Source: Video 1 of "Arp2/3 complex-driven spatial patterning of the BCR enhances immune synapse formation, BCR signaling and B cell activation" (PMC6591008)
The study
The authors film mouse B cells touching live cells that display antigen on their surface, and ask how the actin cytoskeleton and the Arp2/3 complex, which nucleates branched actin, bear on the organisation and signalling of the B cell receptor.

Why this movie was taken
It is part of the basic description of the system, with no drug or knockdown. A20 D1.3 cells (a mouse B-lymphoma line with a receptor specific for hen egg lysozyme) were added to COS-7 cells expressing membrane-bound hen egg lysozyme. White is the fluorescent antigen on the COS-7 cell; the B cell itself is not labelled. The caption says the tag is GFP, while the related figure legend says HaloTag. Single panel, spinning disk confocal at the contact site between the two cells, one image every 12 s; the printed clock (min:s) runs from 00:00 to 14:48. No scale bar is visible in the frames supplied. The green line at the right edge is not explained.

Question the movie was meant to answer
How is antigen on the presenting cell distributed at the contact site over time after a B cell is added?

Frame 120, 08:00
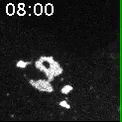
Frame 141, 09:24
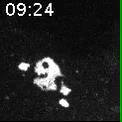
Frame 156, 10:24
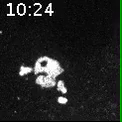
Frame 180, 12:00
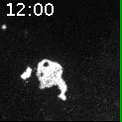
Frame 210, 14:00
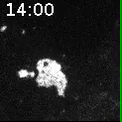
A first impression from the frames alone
A long-lived antigen-free hole stays nearly in place while the mass is remodelled around it. Seen: the hole closes off at about 07:00 and is still there at 14:48, apart from a brief opening at 13:00-13:12. By eye it drifts by only a small fraction of the mass's width, mostly before 09:24. Meanwhile the right arm, the lower patch and the lower-right satellites are pulled in, so the hole starts as the centre of a ring and ends near the upper margin. Inference: fluid, centripetally driven antigen should fill such a gap, and a passive void should be carried with the moving antigen. A near-fixed hole suggests something occupies the site: a COS-7 protrusion or adhesion, or a podosome-like actin core in the B cell with antigen collected around it. From other work, podosome-like structures have an actin core surrounded by receptors, and Arp2/3 builds such cores. A site of poor membrane contact is the simpler alternative.

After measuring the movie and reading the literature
A gap that lingers in gathered antigen
In one B cell gathering antigen into a central patch, a small antigen-free gap trapped between merging clusters lasted about eight minutes; it shrank and shared some of the patch's small movements, and what keeps it open was not tested.

What was not tested comes first. The B cell is unlabelled, there is one plane, and no fixed mark on the COS-7 sheet could be tracked. So nothing here shows why the hole exists. Everything below concerns one hole in one cell unless stated.

As the B cell gathers antigen, separate clusters merge, and from about 07:00 they enclose a dark hole. It is real: closed in 38 of 40 distinct images to 14:48, with a brief opening near 13:00. Its area falls from 53 to about 8 px by frame 183 and then levels off or recovers to 17 px.

Its net shift is about 5 px, but the antigen as a whole also shifts only about 3.5 px, so small movement alone does not show a fixed site. The hole's small steps follow those of the surrounding upper lobe (r = 0.70 and 0.82 over 39 steps) and not a separate satellite. Other measurements go the other way: summed lobe shifts miss the hole by up to 6.4 px, the steps do not follow the connected mass's centroid, and the satellite moved more than the hole. Shared short-term jitter is shown; carriage over minutes is not.

A second gap in the same mass mostly refilled. Enclosed gaps appear by eye in 4 of 5 other movies, but only 1 of 8 control cells in Videos 4 and 6 shows a comparably lasting one, about six minutes. None of 4 CK-666 cells formed a mass in which to look.

Actin evidence from other cells is mixed. In Video 10 the reporter is lower in holes in 28 of 33 measurements, including 4 of 4 for a persistent hole. In Video 2 it is higher in 6 of 10. An actin-rich core is therefore less likely, not excluded.

The simplest account is a space left between merging clusters that fills slowly; poor local contact between the membranes is the main rival. The first reader's inference that something occupies the site cannot be decided from this movie.

The source prints the hole in Fig 1B and a larger antigen ring in one fixed cell in Fig 4D. The passages found discuss coalescence, not holes; several supplements remain unopened. Known actin foci and pods are arranged differently. I rate this as an undiscussed case of incomplete coalescence, of low interest. Labelling both membranes and actin around such a hole, in 3D, would settle it.

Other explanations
(1) Local poor membrane contact, a bump or a trapped object (about 16%). For: lasts 8 min, deep at first, reappears after opening. Untested: no membrane or z data.
(2) B-cell actin-rich or podosome-like core (about 10%). Mixed evidence from other cells on another microscope (repeat measurements of the same holes, so not independent). Against, Video 10 (6 min, CK-689 control): actin reporter lower in the hole than in surrounding antigen in 28 of 33 hole measurements, including 4 of 4 frames where the persistent hole near (184,155) was separately segmented. For, Video 2 (under 4 min): it was higher in 6 of 10 hole measurements, and antigen-free inner areas were brighter in actin than antigen in 8 of 8 frames. Bright foci sit at or in the Video 10 hole edge (maximum up to 225). Colour compression may mix channels. Arp2/3 actin foci are known in B-cell synapses.
(3) COS-7 protrusion or adhesion fixed to the sheet (about 5%). For: small net movement, and summed lobe motion that does not match. Against: shared small steps with the lobe. No fixed COS-7 mark could be tracked.
(4) Artefact: saturation, drift or focus (about 1%). Visible in Fig 1B and in 38 of 40 images. Images near frames 195-199 look softer, so a focus change may explain the brief opening; not tested.

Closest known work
Nearest: PMC6591008 (source; passages and the figures listed opened). Same cells; prints this hole in Fig 1B and a larger antigen ring in Fig 4D, without discussing or tracking either in what I found. Left as new: only the time course of one hole.
PMC6917489 (passages opened): Arp2/3 actin foci meet antigen clusters stochastically and surround lifted clusters. Differs: foci around antigen, not an antigen-free hole lasting minutes.
PMC8236648 (passages opened): germinal centre B cells make actin-supported protrusions enriched in BCR signalling. Differs: cell type, and signal enriched rather than excluded.
PMC8076898 (passages opened): same system and laboratory; cSMAC defined as over 90% of antigen in one or two clusters; no passage on holes returned.
PMC12936205 and PMC4448150 (abstracts only): T-cell synapse microclusters and actin clearance.

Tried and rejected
A first tracker lost the hole at about frame 186, so a check tracking is discarded. The lobe correlation in a check included the hole and was replaced by the filled-hole version. Top-left spots were tried as fixed marks, but the measured centroids wandered. Correlation with the connected-mass centroid was absent and with the upper edge weak; both are reported against my reading. My first version said that actin was usually not raised in holes in Videos 2 and 10; counting a check shows that holds for Video 10 (28 of 33) but not Video 2 (4 of 10), so the claim is narrowed and the actin rival raised. Hole counts in Videos 4 and 6 are by eye. A comparison of hole frequency with Arp2/3 inhibited was not possible.

